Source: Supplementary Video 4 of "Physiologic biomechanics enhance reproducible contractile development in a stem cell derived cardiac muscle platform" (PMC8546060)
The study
The authors seed purified cardiomyocytes made from human induced pluripotent stem cells onto soft elastic silicone (PDMS, 8 kPa) printed with fibronectin rectangles of 308 × 45 µm, aiming for about 6–12 cells per rectangle. They call each resulting multicellular strip a two-dimensional cardiac muscle bundle (2DMB) and study its structure, contraction and development.

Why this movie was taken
It is live imaging of one 2DMB at 40X, made from a desmoplakin-GFP reporter line. Red is SiR-actin, a cell-permeant dye for F-actin, used here to show myofibrils. The GFP signal, which marks intercalated disks, is not shown here; it appears in a companion movie of the same bundle. Single panel, 27 frames, with the rectangle's long axis running left to right. No drug treatment is mentioned. No clock or scale bar is visible in the frames checked; the frame interval and the bundle's age are not stated for this movie.

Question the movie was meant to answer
How are the F-actin-labelled structures arranged in a live bundle, and how, if at all, do they and the bundle outline move over the recording?

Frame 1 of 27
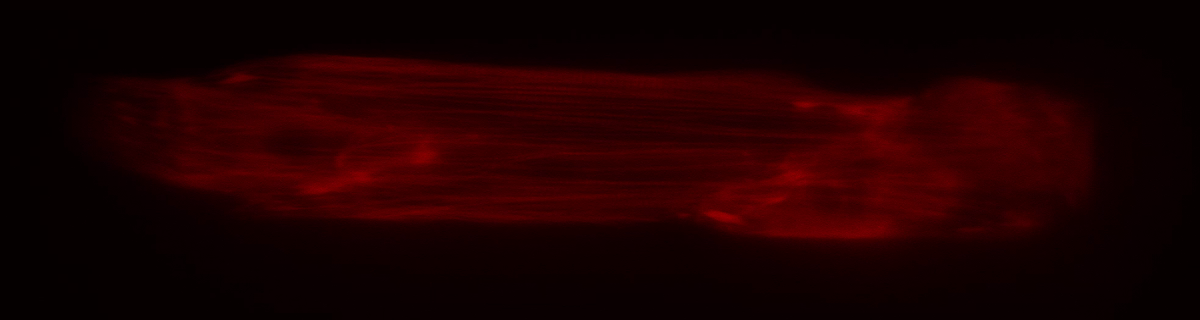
These iPSC-derived cardiomyocytes have joined into one strip of muscle, with the fibronectin rectangle limiting where they can attach. In cardiomyocytes generally, F-actin forms the sarcomeres' thin filaments. A calcium rise lets myosin pull on them, sarcomeres in series shorten the myofibril, and intercalated disks pass the force to the next cell while gap junctions spread excitation. Adhesions to the soft silicone carry the load at the bundle's edges, and the 8 kPa substrate can yield to it. The recording asks whether this actin array is organized to pull along one axis, and whether it and the outline move.

At this moment the SiR-actin-labelled myofibrils run nearly parallel to the long axis through the middle of the bundle, some continuing over long distances, so shortening there should add up along its length. Toward both ends, the cells hold brighter, oblique actin patches. In the companion movie of this bundle, desmoplakin puncta are concentrated along these patches, so they are probably where myofibrils anchor at cell junctions; adhesions or overlapping cells could add to their brightness. An oval gap among the fibrils near one end is probably a nucleus. At the other end, the close-up shows faint, blurred actin, perhaps sparser myofibrils or tissue out of focus. A single frame cannot show whether the bundle is relaxed or contracting.

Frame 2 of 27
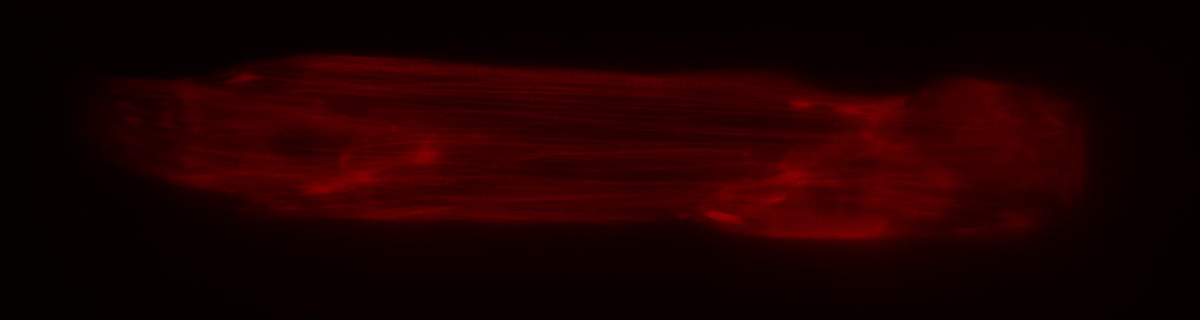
The bundle is shortening along its long axis. The far end, where the actin is faint, draws inward by about half a percent of the bundle's length, and the actin patches beside it shift the same way. At the opposite end, the cell edge and actin marks beyond the probable nucleus move toward the middle by a similar amount. Because the two sides converge, stage drift is a poor explanation and contraction a good one. Two frames cannot show whether this is the start of a contraction or a later part.

The fibrils in the middle keep their alignment and shift much less than the ends, as expected if sarcomeres in series add their shortening outward. Myosin pulling on actin after a calcium rise is the probable driver, but neither is visible here. Actin along the long sides near each end travels with the tip, so side adhesions are not holding those cells in place. The moving ends suggest that the soft substrate there is yielding, or that the cell edge is moving over it.

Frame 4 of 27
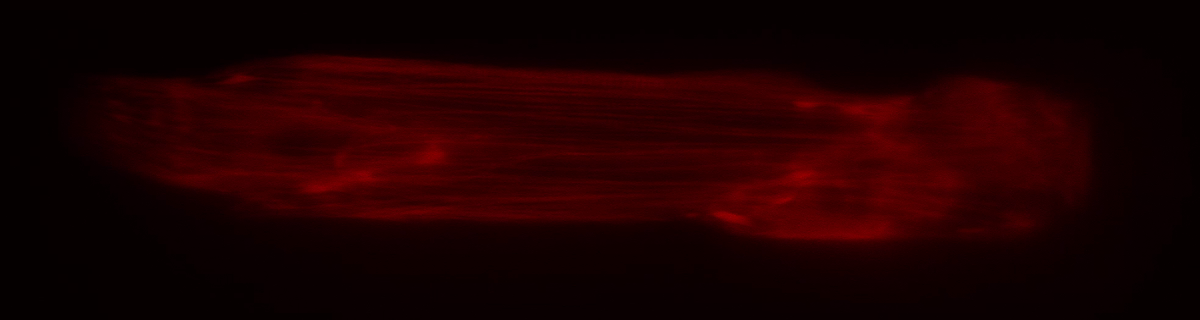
The bundle now lengthens, as expected for a heart muscle beat passing into relaxation. The faint end barely moves at first while the opposite end already starts outward, then both spread apart by frame 4. This divergence argues against stage drift and places frame 2 at about peak shortening.

The recoil is not symmetrical. As the end with the probable nucleus re-extends, the central fibrils and the junction-like streaks beside the faint end all shift toward the faint end, by roughly half to nearly one percent of bundle length. The oblique actin structure beside the nucleus is pulled from both sides: its inner tip moves with the middle while its nuclear side moves outward, so it regains the length it lost. Cells toward the faint end are therefore probably still pulling while those at the nucleus end let go, so one side of the strip stretches the other.

Underneath, calcium is probably being cleared and myosin is releasing actin, earlier at one end than at the other, with titin and the strained silicone aiding the return. The quick reversal favours elastic substrate yielding over crawling of the cell edge. The myofibrils stay parallel, so the motion remains mainly axial.

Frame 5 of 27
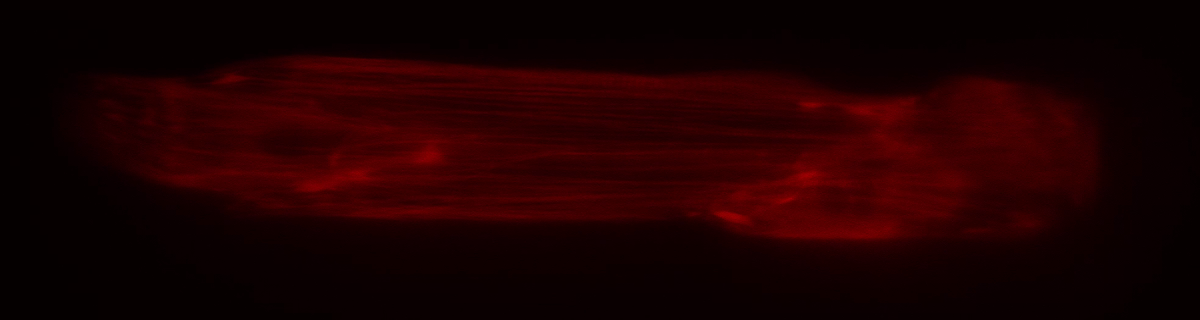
The bundle is still relaxing and lengthens further along its axis, now by similar steps at both ends. At the faint end, the cell edge and the oblique streak inside it travel outward together, actin patches farther in move somewhat less, and the junction-like marks toward mid-bundle move about half as far in the same direction. Displacement therefore grows toward the edge, so the cells at this end are now being drawn out. At the opposite end, the actin beyond the probable nucleus shifts outward almost as far, which again argues against stage drift.

The oblique structure beside the nucleus moves outward too, but its inner tip lags, so this junction-like region is now longer than when the strip first began to recoil. The central fibrils stay displaced toward the faint end. This fits cells on the faint side holding tension longer than those at the nucleus end, perhaps because their cross-bridges detach later, although softer anchorage there could also contribute.

Sarcomeres are probably re-extending as cross-bridges detach, with titin and the strained silicone supplying recoil. The fibrils remain parallel throughout, keeping the motion axial.

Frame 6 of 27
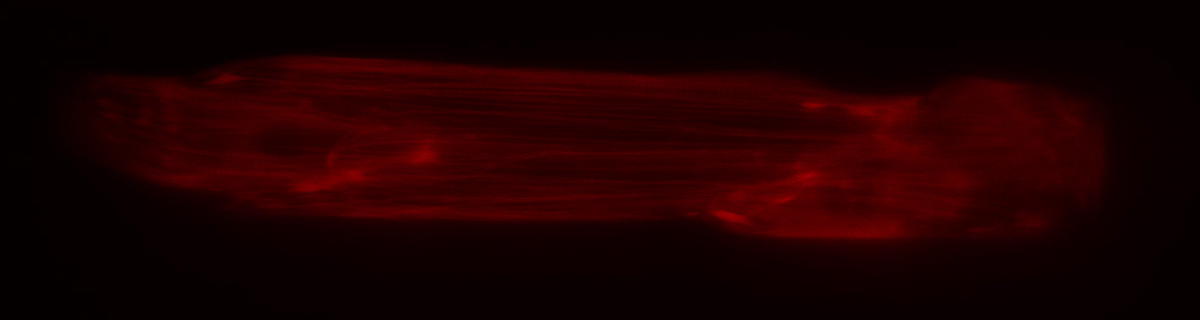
The bundle is still relaxing, with both ends moving outward along the long axis. At the faint end, the cell edge and the oblique actin streak just inside it advance together by a clear step, and the patch beside the straighter long edge moves almost as far. Actin beside the indented long edge moves only about a third as far, and the junction-like marks toward mid-bundle nearly stay put. The terminal cell is therefore being stretched unevenly, more along its indented side, perhaps because the junctions on that side have already largely recovered or because its fibrils attach differently there.

At the opposite end, the oblique structure beside the probable nucleus and the actin mark near the long edge also shift outward, so the recoil is shared by both sides. The inner tip of the oblique structure now moves more than its outer part, and the central fibrils drift back in the same direction, so the pull that carried the middle toward the faint end is fading. Continued lengthening over several frames fits gradual cross-bridge detachment, with titin and the strained silicone pulling the cells out. The streak at the faint end also looks crisper, as expected when motion slows.

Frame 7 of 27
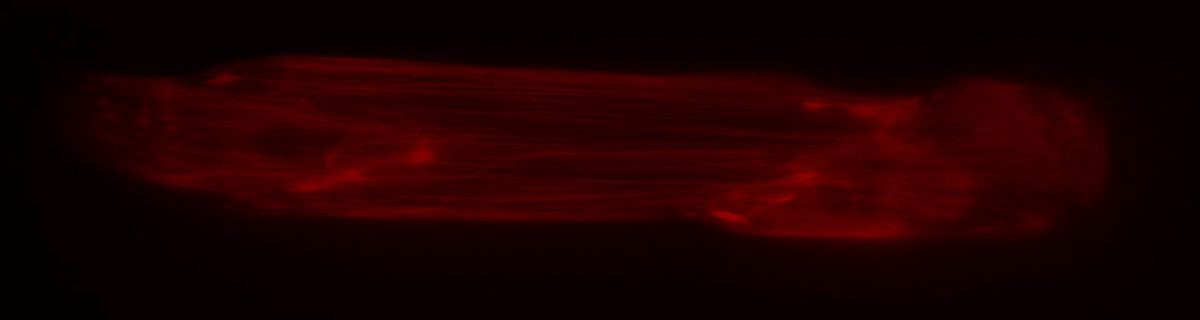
The bundle is still relaxing, but the motion is now small. The faint end's edge creeps slightly outward, and the actin beyond the probable nucleus moves a little the other way, so the strip is still lengthening along its axis and is within a few percent of completing its recoil.

The inner parts are settling as well. The inner tip of the oblique structure beside the nucleus and the junction-like patch at the far side of the parallel fibrils both shift slightly toward the nucleus end, completing the return of the middle. That patch also dims a little, while the streaks below it and the actin along the nearby long edge hold nearly still. The cells between this region and the faint end are regaining length, so different fibrils may be entering the focal plane. That explains the uneven brightness better than actin assembly or loss, which would be hard to separate from a beat-related focus shift. Desmoplakin in the companion movie of this bundle is concentrated along these marks, so the last sarcomeres to re-extend probably lie close to the cell junctions.

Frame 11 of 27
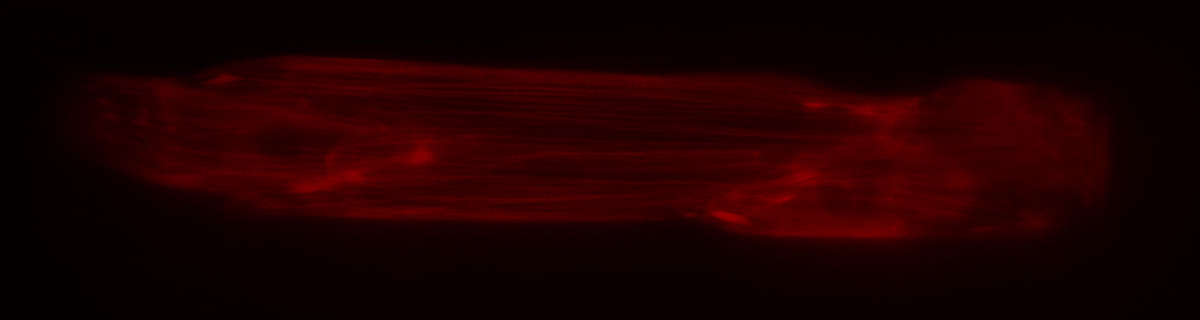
The bundle has reached its resting length and stays there, as heart muscle does in the pause between beats. From frame 7 to frame 11 both ends, the oblique actin beside the probable nucleus and the junction-like streaks near the faint end keep their positions, with only flicker-sized differences. The fast outward recoil has therefore given way to a plateau, which supports reading the earlier motion as one beat's relaxation rather than drift or slow crawling.

Underneath, cytosolic calcium is probably low, with troponin-tropomyosin blocking most myosin binding, while residual tension in the fibrils balances the adhesions and the silicone. The myofibrils remain parallel at rest, so their alignment does not depend on active shortening. Beside the junction-like streaks, a dim oval free of fibrils is probably a second nucleus, which would place a cell body there. The pause's duration cannot be given without a frame interval.

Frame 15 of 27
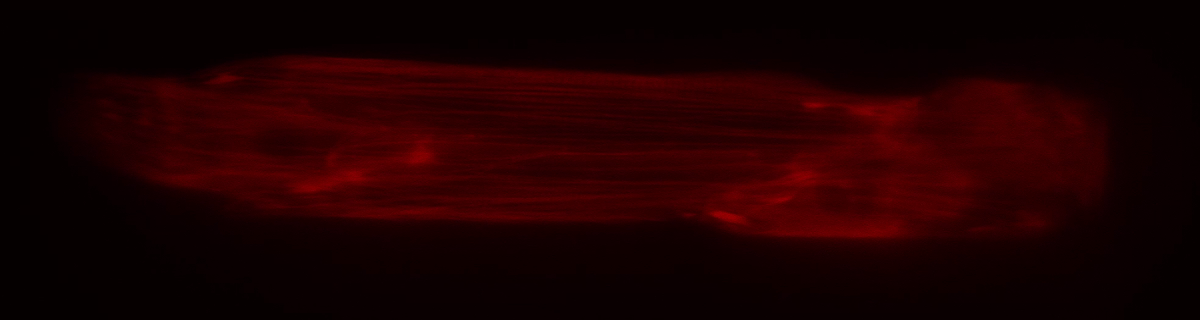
The bundle stays at its resting length through frame 14, then begins its next beat at frame 15. Until then both ends, the oblique actin beside the probable nucleus and the junction-like streaks keep their places, so passive tension still balances the adhesions and silicone.

At frame 15 landmarks at both ends shift toward mid-bundle by a small but consistent step, well above their jitter during the pause: the faint end's edge and streak one way, and the small actin marks and long-edge streak beyond the probable nucleus the other way. This convergence argues against stage drift. Actin detail at both ends also softens, which fits cells moving during the exposure. Within the strip, the clearest early shortening is in the oblique junction-like structure beside the nucleus, although such small motions cannot rank the regions firmly.

Rising calcium is probably releasing troponin-tropomyosin's block so that myosin can pull. The middle fibrils stay parallel and move least.

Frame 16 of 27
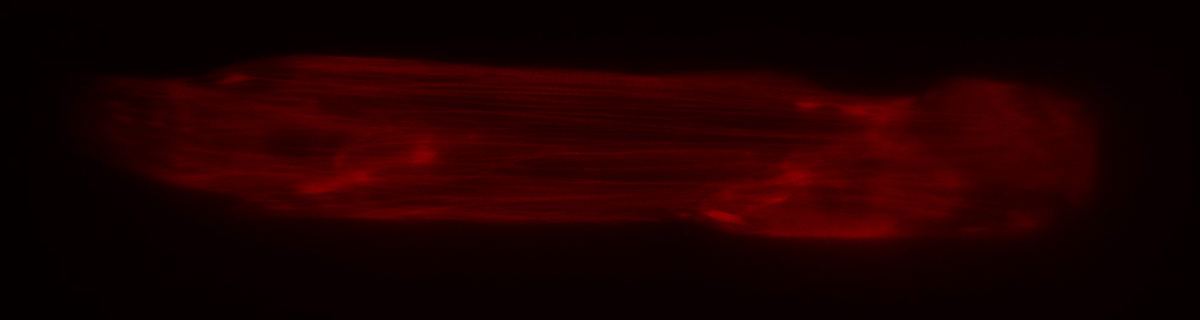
The bundle is now contracting strongly. Both ends are pulled toward the middle in one frame interval, by about two percent of bundle length in total: the cell edge and oblique streak at the faint end move clearly inward, while the long-edge actin streak beyond the probable nucleus moves the opposite way. This convergence rules out simple stage drift, and a focus change would not explain it.

The junction-like streaks shift less and the central fibrils least, so shortening accumulates outward from mid-bundle. The oblique structure beside the nucleus is compressed, its outer tip moving much further than its inner one, and it has already done most of the shortening seen at the first beat's peak. The cells just inside the faint end have shortened less. The nucleus end therefore seems to lead, perhaps through earlier or faster activation or a lighter load.

At the faint end, actin beside the straighter long edge travels as far as the cell edge, while that beside the indented edge travels about two thirds as far. Myosin is probably cycling on calcium-activated thin filaments, with the soft silicone yielding beneath the ends. This inward step is faster than any outward step of the earlier relaxation.

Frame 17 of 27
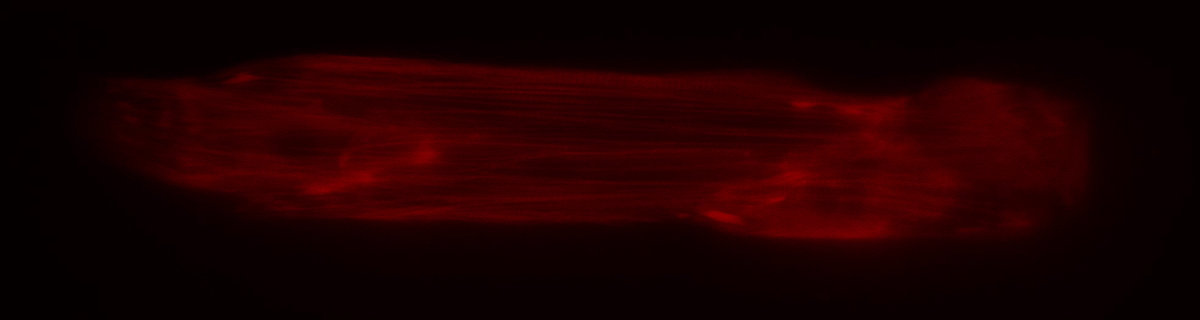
The bundle is still contracting and is now shorter than in frame 16. At the faint end, the cell edge and the oblique streak inside it move further toward mid-bundle by equal amounts, the patches near the long edges move about two thirds to three quarters as far, and actin farther in moves less. Beyond the probable nucleus, the long-edge streak shifts the opposite way, so both ends are still converging as the parallel central fibrils shift little. The outermost tip travels as a unit, but the terminal cell behind it is itself shortening, as are the cells between it and the middle.

Actin detail at both ends looks crisper than in frame 16, as expected with less motion blur: the bundle shortens by about a third less than in the previous interval. Slowing would be expected as myosin's pull meets rising resistance from strained silicone and compressed cell structures, and as calcium begins to fall. Peak shortening may be near, but only a reversal would show it.

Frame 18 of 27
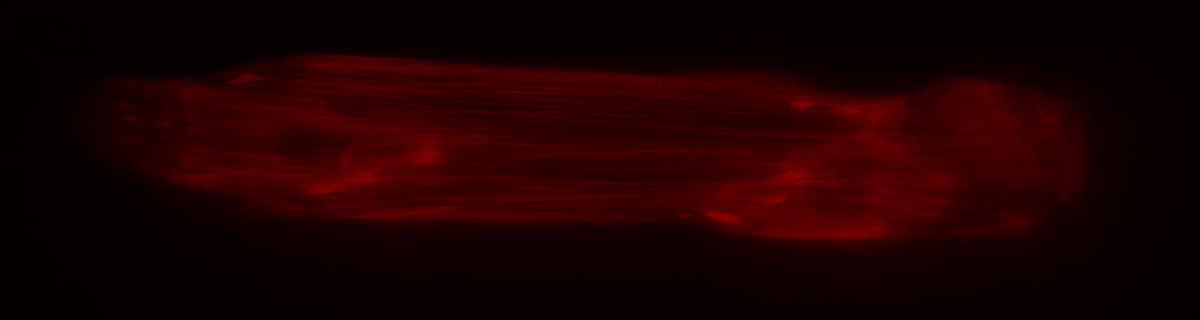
The bundle is probably at or close to peak shortening: contraction has slowed sharply, and the strip is now about 4 percent shorter than in the pause. Both ends still move inward a little. At the faint end, the cell edge and the oblique streak step in together and the patches near the long edges move about half as far; beyond the probable nucleus, the long-edge streak moves the opposite way by a similar amount.

The strip no longer acts in step along its length. The oblique structure beside the nucleus begins to lengthen, its inner tip shifting toward the faint end, and the central fibrils start to drift the same way. Meanwhile the cells between the junction-like streaks and the faint end keep shortening. Cells on the faint side are probably still gaining or holding force as myosin's pull fades near the nucleus, so the balance point inside the strip begins to move; differences in calcium decay, myosin detachment or load could each cause this.

A faint transverse actin band just inside the edge is now clearer, perhaps from bunching or reduced motion blur. The ends show no outward recoil yet.

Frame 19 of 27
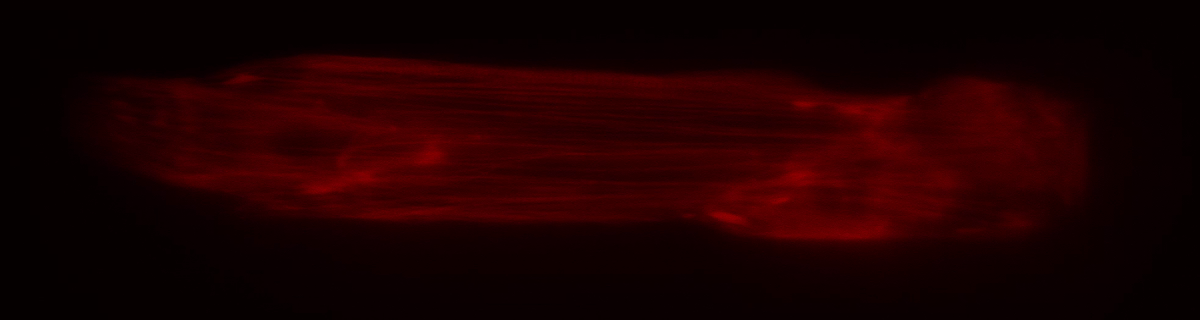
The bundle has begun to relax, so frame 18 was close to peak shortening. Both ends now move outward, but unequally. Beyond the probable nucleus, the terminal cell's faint actin marks shift away from mid-bundle by a clear step and the long-edge streak moves the same way, while the faint end's edge moves out only slightly. This divergence rules out simple stage drift.

The largest motion toward the faint end is inside the strip. The junction-like streaks shift that way more than twice as far as the edge itself, the central fibrils follow, and the inner tip of the oblique structure beside the nucleus moves with them. The nucleus end is thus lengthening while cells between the junction-like streaks and the faint end are still shortening, and these probably drag the middle toward themselves. The same swing followed the first beat.

At the nucleus end, calcium is probably falling and cross-bridges are detaching faster than they re-form. On the faint side, activation may last longer, or the released load may simply let still-active sarcomeres shorten further. Shortening ran over about three frames with no visible hold at the peak, as expected for a twitch rather than sustained contracture.

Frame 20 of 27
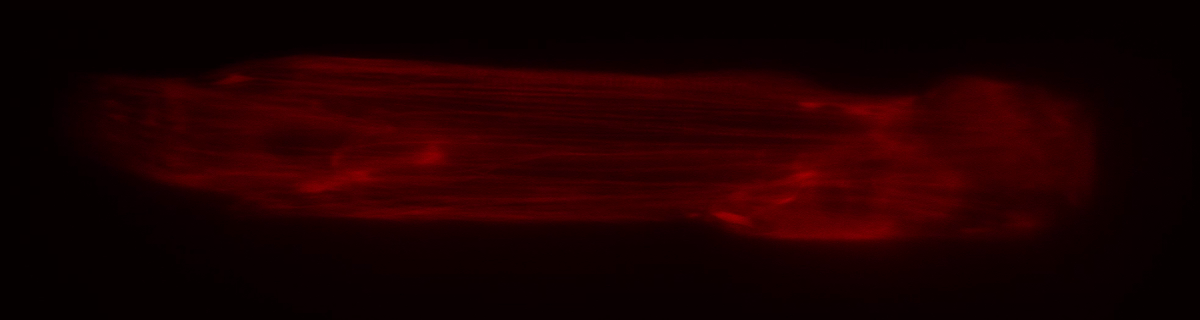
The bundle is now relaxing at its fastest, and both ends recoil. At the faint end, the cell edge and the oblique streak take equal outward steps, with the actin patches near the long edges moving almost as far, so most of the terminal cell is being carried. Beyond the probable nucleus, the long-edge streak and terminal actin move in the opposite direction by a similar amount.

The middle still travels toward the faint end. The junction-like streaks and nearby central fibrils shift that way again, and the mid-bundle fibrils now lie past their resting positions by about half a percent of bundle length. Between this displaced middle and the recoiling nucleus end, the oblique actin structure is drawn out to a few percent longer than at rest. The cells toward the faint end are the most shortened part of the strip, so they are probably still bearing tension and stretching the already relaxing region. In the companion movie desmoplakin is concentrated along this structure, so the stretch probably loads a cell junction.

Strained silicone and titin are probably pulling cells out as cross-bridges detach. Because the first beat recoiled in the same way, the pattern probably reflects lasting differences between cells or their anchorage rather than chance.

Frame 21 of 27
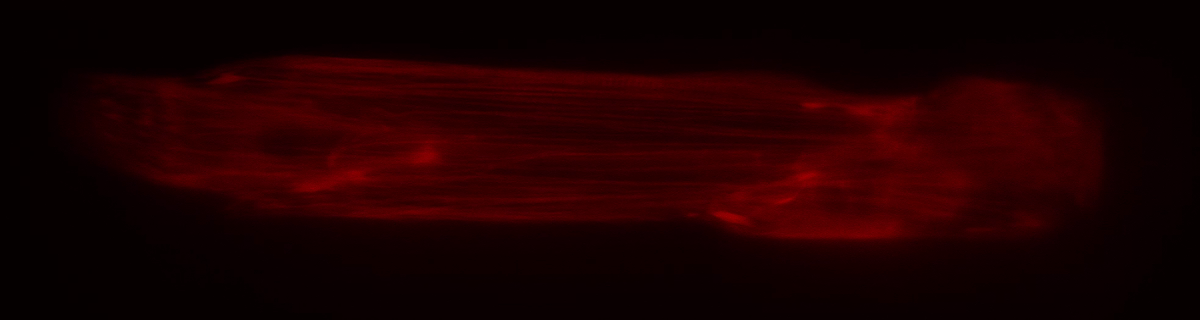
The bundle is still relaxing, and the faint-side cells now let go. At the faint end, the cell edge and the oblique streak move outward again, the patch near the straighter long edge almost as far, and actin beside the indented edge about half as far, while the junction-like streaks barely move. Most of the lengthening therefore lies between those streaks and the tip, in the cells that had stayed short longest.

The middle reverses. The central fibrils and the inner tip of the oblique structure beside the probable nucleus turn back toward the nucleus end, as the rest of that structure and the long-edge streak there continue outward. Loss of pull from the faint side explains this return: the stretched cells and strained silicone near the nucleus can now draw the middle back.

Cross-bridges are probably detaching on the faint side as calcium falls, about one to two frames after the nucleus end began to lengthen. Later calcium decay, slower myosin detachment or delayed excitation could produce such a lag; actin alone cannot say which. The fibrils stay parallel, so the exchange of length between cells remains along one axis.

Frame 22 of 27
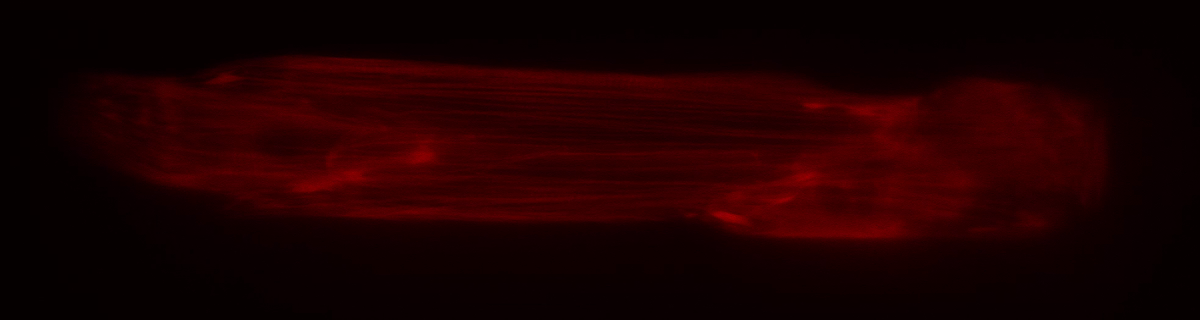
The bundle is still relaxing, and its two ends continue to move apart by smaller steps. At the faint end, the cell edge and the oblique streak advance outward together, actin near the straighter long edge follows at about four fifths of that distance, and actin beside the indented edge at about half. Late in the first relaxation (frame 6) the indented side also lagged, so the uneven recoil looks repeatable and probably reflects local junctions, anchorage or fibril layout.

Beyond the probable nucleus, the long-edge streak shifts the opposite way. The inner tip of the oblique structure moves with it and further, so its stretch is disappearing, and the central fibrils and junction-like streaks slip back toward their resting places.

Remaining cross-bridges are probably detaching as calcium falls, with titin and strained silicone still supplying recoil. Thin actin bands near the faint edge look clearer, probably because the cell is slowing, though flattening or a focus change would look similar. More than nine tenths of the shortening has now been undone, but the faint end has not quite reached its resting position.

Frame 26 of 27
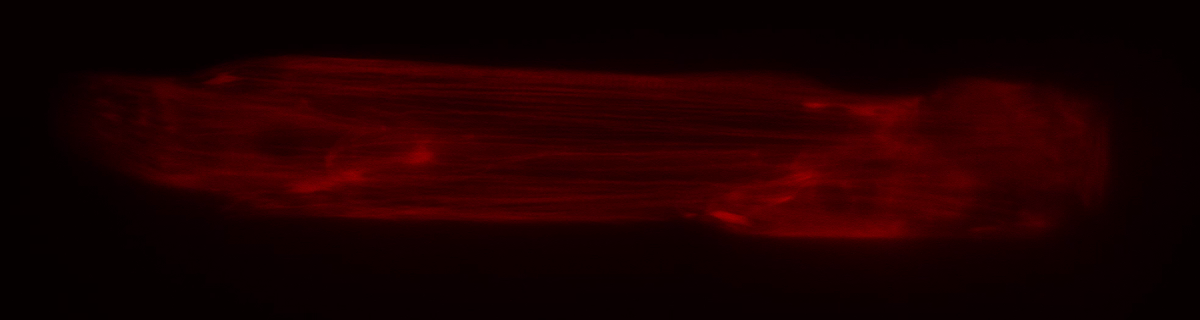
The bundle is back at rest in the pause after its second beat. After frame 22 the faint end makes one last small outward adjustment, and from about frame 23 both ends, the oblique actin beside the probable nucleus and the junction-like streaks keep their places, with differences no larger than flicker.

Relaxation took about four to five frames in each beat, after which the strip held still. The repeat fits rhythmic twitching with elastic recovery, in which myosin's shortening is undone by titin and strained silicone. Cytosolic calcium is probably low again, with troponin-tropomyosin blocking most cross-bridges. The pause should last until the next excitation, whether that comes from spontaneous pacemaking, common in iPSC-derived cardiomyocytes, or from pacing, which is not mentioned.

The central myofibrils remain parallel and have returned to their resting positions after swinging toward the faint end, and the junction-like streaks are unbroken, so the bundle shows no visible actin rearrangement from this beat. Two peaks are too few to judge how regular the rhythm is.

